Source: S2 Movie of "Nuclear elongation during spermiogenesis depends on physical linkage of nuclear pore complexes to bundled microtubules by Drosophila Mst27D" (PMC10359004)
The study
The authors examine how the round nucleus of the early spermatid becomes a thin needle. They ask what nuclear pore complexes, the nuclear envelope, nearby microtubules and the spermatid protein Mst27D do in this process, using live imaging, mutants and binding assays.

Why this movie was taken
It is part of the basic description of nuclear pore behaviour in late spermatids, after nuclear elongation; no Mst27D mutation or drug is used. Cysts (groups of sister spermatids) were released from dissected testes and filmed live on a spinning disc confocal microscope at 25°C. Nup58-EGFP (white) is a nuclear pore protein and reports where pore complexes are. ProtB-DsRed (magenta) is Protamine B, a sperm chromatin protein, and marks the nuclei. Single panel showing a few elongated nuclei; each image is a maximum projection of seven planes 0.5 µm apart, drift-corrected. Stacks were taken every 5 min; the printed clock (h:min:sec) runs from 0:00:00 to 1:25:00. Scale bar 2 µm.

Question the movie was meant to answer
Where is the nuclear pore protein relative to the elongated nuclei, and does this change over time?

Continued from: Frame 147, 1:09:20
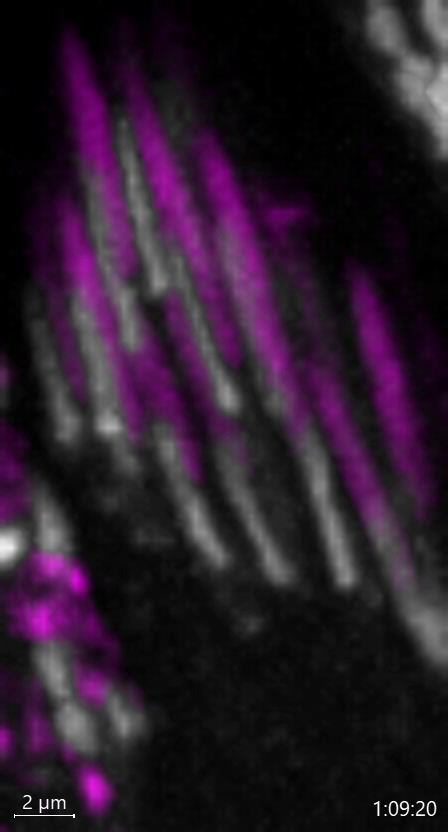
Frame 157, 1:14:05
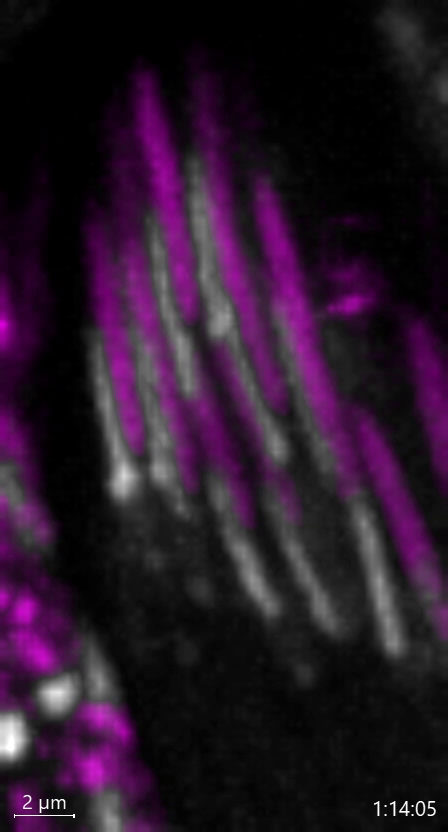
The pores pause relative to the chromatin in this interval: the cyst travels about 2.3-2.5 µm toward its outer side and the probable tail end, carrying nuclei and pore-rich envelope together. A single new stack, first seen at 1:10:17 and then held, leaves the Nup58 overhang at roughly 5-5.5 µm in the neighbour, about 4 µm in the leader and 3 µm in the next sister inward. A second stack without clear growth in the leader supports stepwise or slowing redistribution, though gains below about 0.3 µm could be missed. Shared motion also shows that the displaced bands remain mechanically coupled to their cells.

In the neighbour, the diffuse Nup58 over chromatin now resolves more clearly along the inner flank, probably through rolling. It may be pores left behind or another sister's band, so clearing remains unproven. The innermost nucleus brightens and its band gains a bright tip just past the chromatin, consistent with entering the volume at an earlier stage. Faint cytoplasmic Nup58 spots beyond the bands move with the cyst; no shedding is visible.

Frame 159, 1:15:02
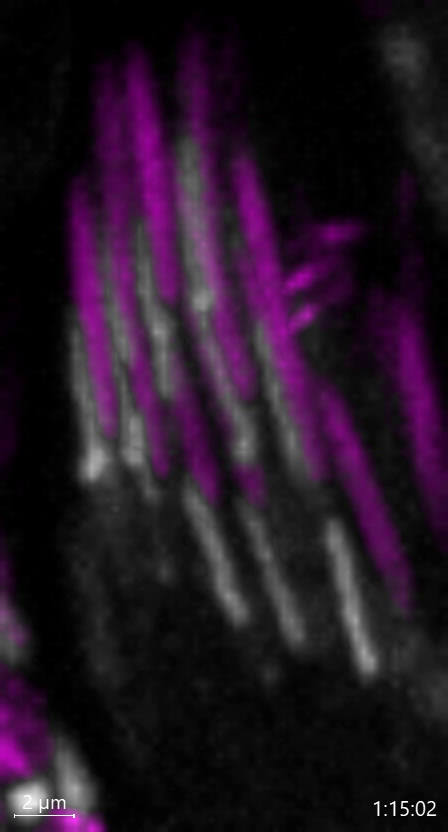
Pore-rich envelope resumes its advance past the chromatin after the pause. In the new stack, Nup58's overhang grows to about 6.5–7 µm in the neighbour, 5 µm in the leader and 4 µm in the next sister inward, each gaining roughly 1 µm. Nuclei shift back, away from the probable tail end, while these Nup58 tips hold or advance; in the innermost sisters, whose overhang is unchanged, band and nucleus move back together. Common drift therefore cannot explain the gain, and the uneven stages look genuine.

The advancing bands keep lengths of about 4.5–5 µm, so pores probably move as a block. The neighbour's band now starts about 1.5 µm beyond its chromatin, as if pore-rich envelope had cleared the compacted nucleus. Dimmer Nup58 stays on that nucleus's inner flank, so the advanced band could instead belong to the next nucleus outward, but it gained on that one too. Growth, pause and renewed growth favour stepwise movement, although rolling adds scatter.

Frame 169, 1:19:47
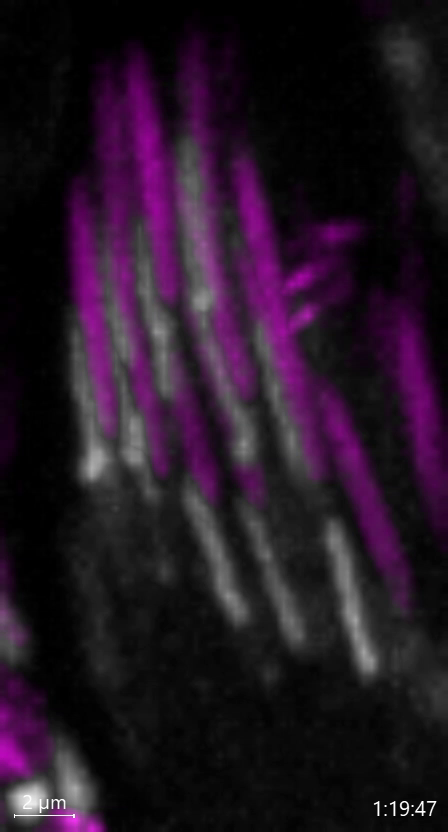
The spermatids show no visible change. Every Nup58 band, ProtB-DsRed rod and faint cytoplasmic patch keeps its place and texture, so this is the 75-min stack held on screen and says nothing about whether the pores have advanced further.

The held stack does expose a doubt about the neighbour. The innermost spermatid has a band on its inner side, with another just outside it, so the flank on which a band lies does not settle which nucleus it belongs to. If the advanced band I gave to the neighbour belonged instead to the next nucleus outward, it would overhang that one by only about 2 µm, and 6.5–7 µm would be an upper estimate. That alternative looks less likely, because at 60–65 min the outward nucleus was trailed by its own Nup58, extending past its chromatin on the outer side, and blurred signal still lies there. Clearing of the neighbour's nucleus is therefore probable but not certain. The leader and the next sister inward, at about 5 and 4 µm, remain the better evidence for tailward redistribution.

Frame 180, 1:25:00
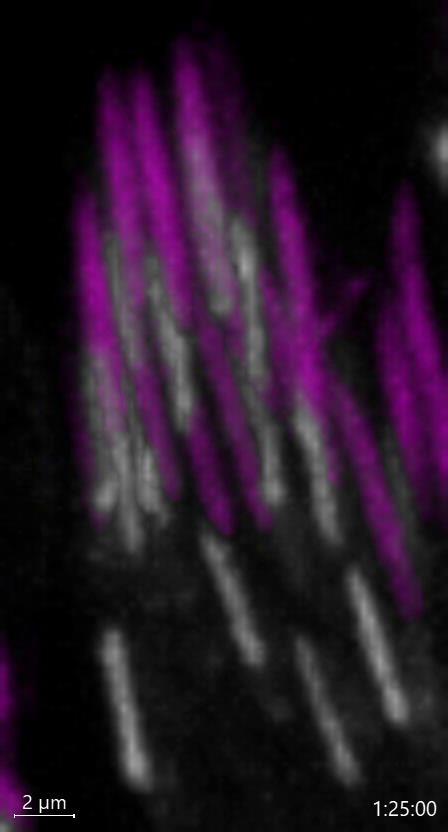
Pore-rich envelope now appears to separate from the compacted nucleus as a block. In the leader, Nup58's overhang grows from about 5 µm to nearly 6 µm in the 80-min stack, then to about 9 µm in the final stack, while the chromatin end moves only a few tenths of a micrometre. Its band stays about 5 µm long and slides along its own axis, leaving a gap of about 4 µm. This last step averages at least 0.6 µm per minute, several times the earlier pace, unless another sister's band has replaced it.

The neighbour's band also advances, by roughly 0.5 µm and then somewhat more past its own nucleus. The next sister inward gains no more than about 0.5 µm, then pauses, while innermost bands largely stay beside chromatin, supporting asynchronous progress. An already separate band sharpens on the inner side at 80 min, where only a blurred streak lay before, so it entered focus rather than forming there; it then moves about 1 µm tailward. Short ProtB-DsRed rods crossing the outer nuclei at a steep angle carry no clear Nup58 and probably belong to another bundle. Microtubules may carry these pores toward disposal, but neither microtubules nor disposal is shown.

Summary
Late spermatids compact their chromatin into needles while keeping pore-rich envelope on one flank, then shift that envelope lengthwise off the nucleus. At 0:00, Nup58 bands about 7–8.5 µm long lay beside most ProtB-DsRed rods. Through about 25 min, cyst drift and rolling dominated; Nup58 gained on chromatin by at most about 0.2 µm per stack, too little to be convincing. An overhang toward the probable tail end appeared near 30 min and persisted at 35 min. From 40 to 60 min it grew unevenly, to almost 5 µm in the leading spermatid. Growth stalled in that spermatid around 65–70 min and resumed at 75 min. By 1:25:00, several compact bands about 5 µm long lay beyond their chromatin, while others still flanked nuclei. The chromatin rods stayed long, so nuclear shortening alone cannot explain this separation. Other work places a microtubule bundle, the dense complex, along the pore-rich side of the elongating nucleus (PMC7765066), so microtubules may guide or pull the envelope here, but neither microtubules nor membrane was labelled. Rolling made some band–nucleus pairings uncertain.

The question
The movie answers clearly that Nup58 changes position. Its bands first run along one side of the elongated nuclei (0:00:00, 0:24:42), then overhang chromatin toward the probable tail end (0:44:38, 1:04:35), and finally lie separate beyond it in several spermatids (1:25:00). Similar displacement in several sisters makes mispairing an inadequate general explanation. The rate in any one spermatid is only partly answered: stacks came every 5 min, the cyst rolled, and the leader's late jump may reflect a substituted band. The movie does not show the driving force, whether membrane travels with Nup58, whether whole pores remain assembled, or their final fate.

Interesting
1. The leading band keeps a length of 5–6 µm from 35 min to the end, while its overhang grows from about 2 to 9 µm. Pores therefore seem to travel as one cohesive domain. Early flanking bands are longer, about 7–8.5 µm, so pores may be gathered before they advance, but no single band was followed through shortening. Fairly confident about the constant length, less about earlier shortening. Photoconvert part of a band and image it with a membrane marker in deeper, faster volumes.

2. Sisters differ: at 1:25:00 some bands are separate while innermost bands still flank chromatin. Despite shared cytoplasm, local nuclear or microtubule state may set release time. Fairly confident about the mixture, less about its cause. Track whole cysts and relate release to protamine loading and microtubule signal.

3. Advance seems uneven: about 0.1 µm per minute, a stall, then perhaps at least 0.6 µm per minute, all far slower than freely running motors. Tethers may restrain the band until they break. Low confidence, given sampling and pairing. Image every 10–20 s, and compare microtubule disruption or *Mst27D* loss at this stage.

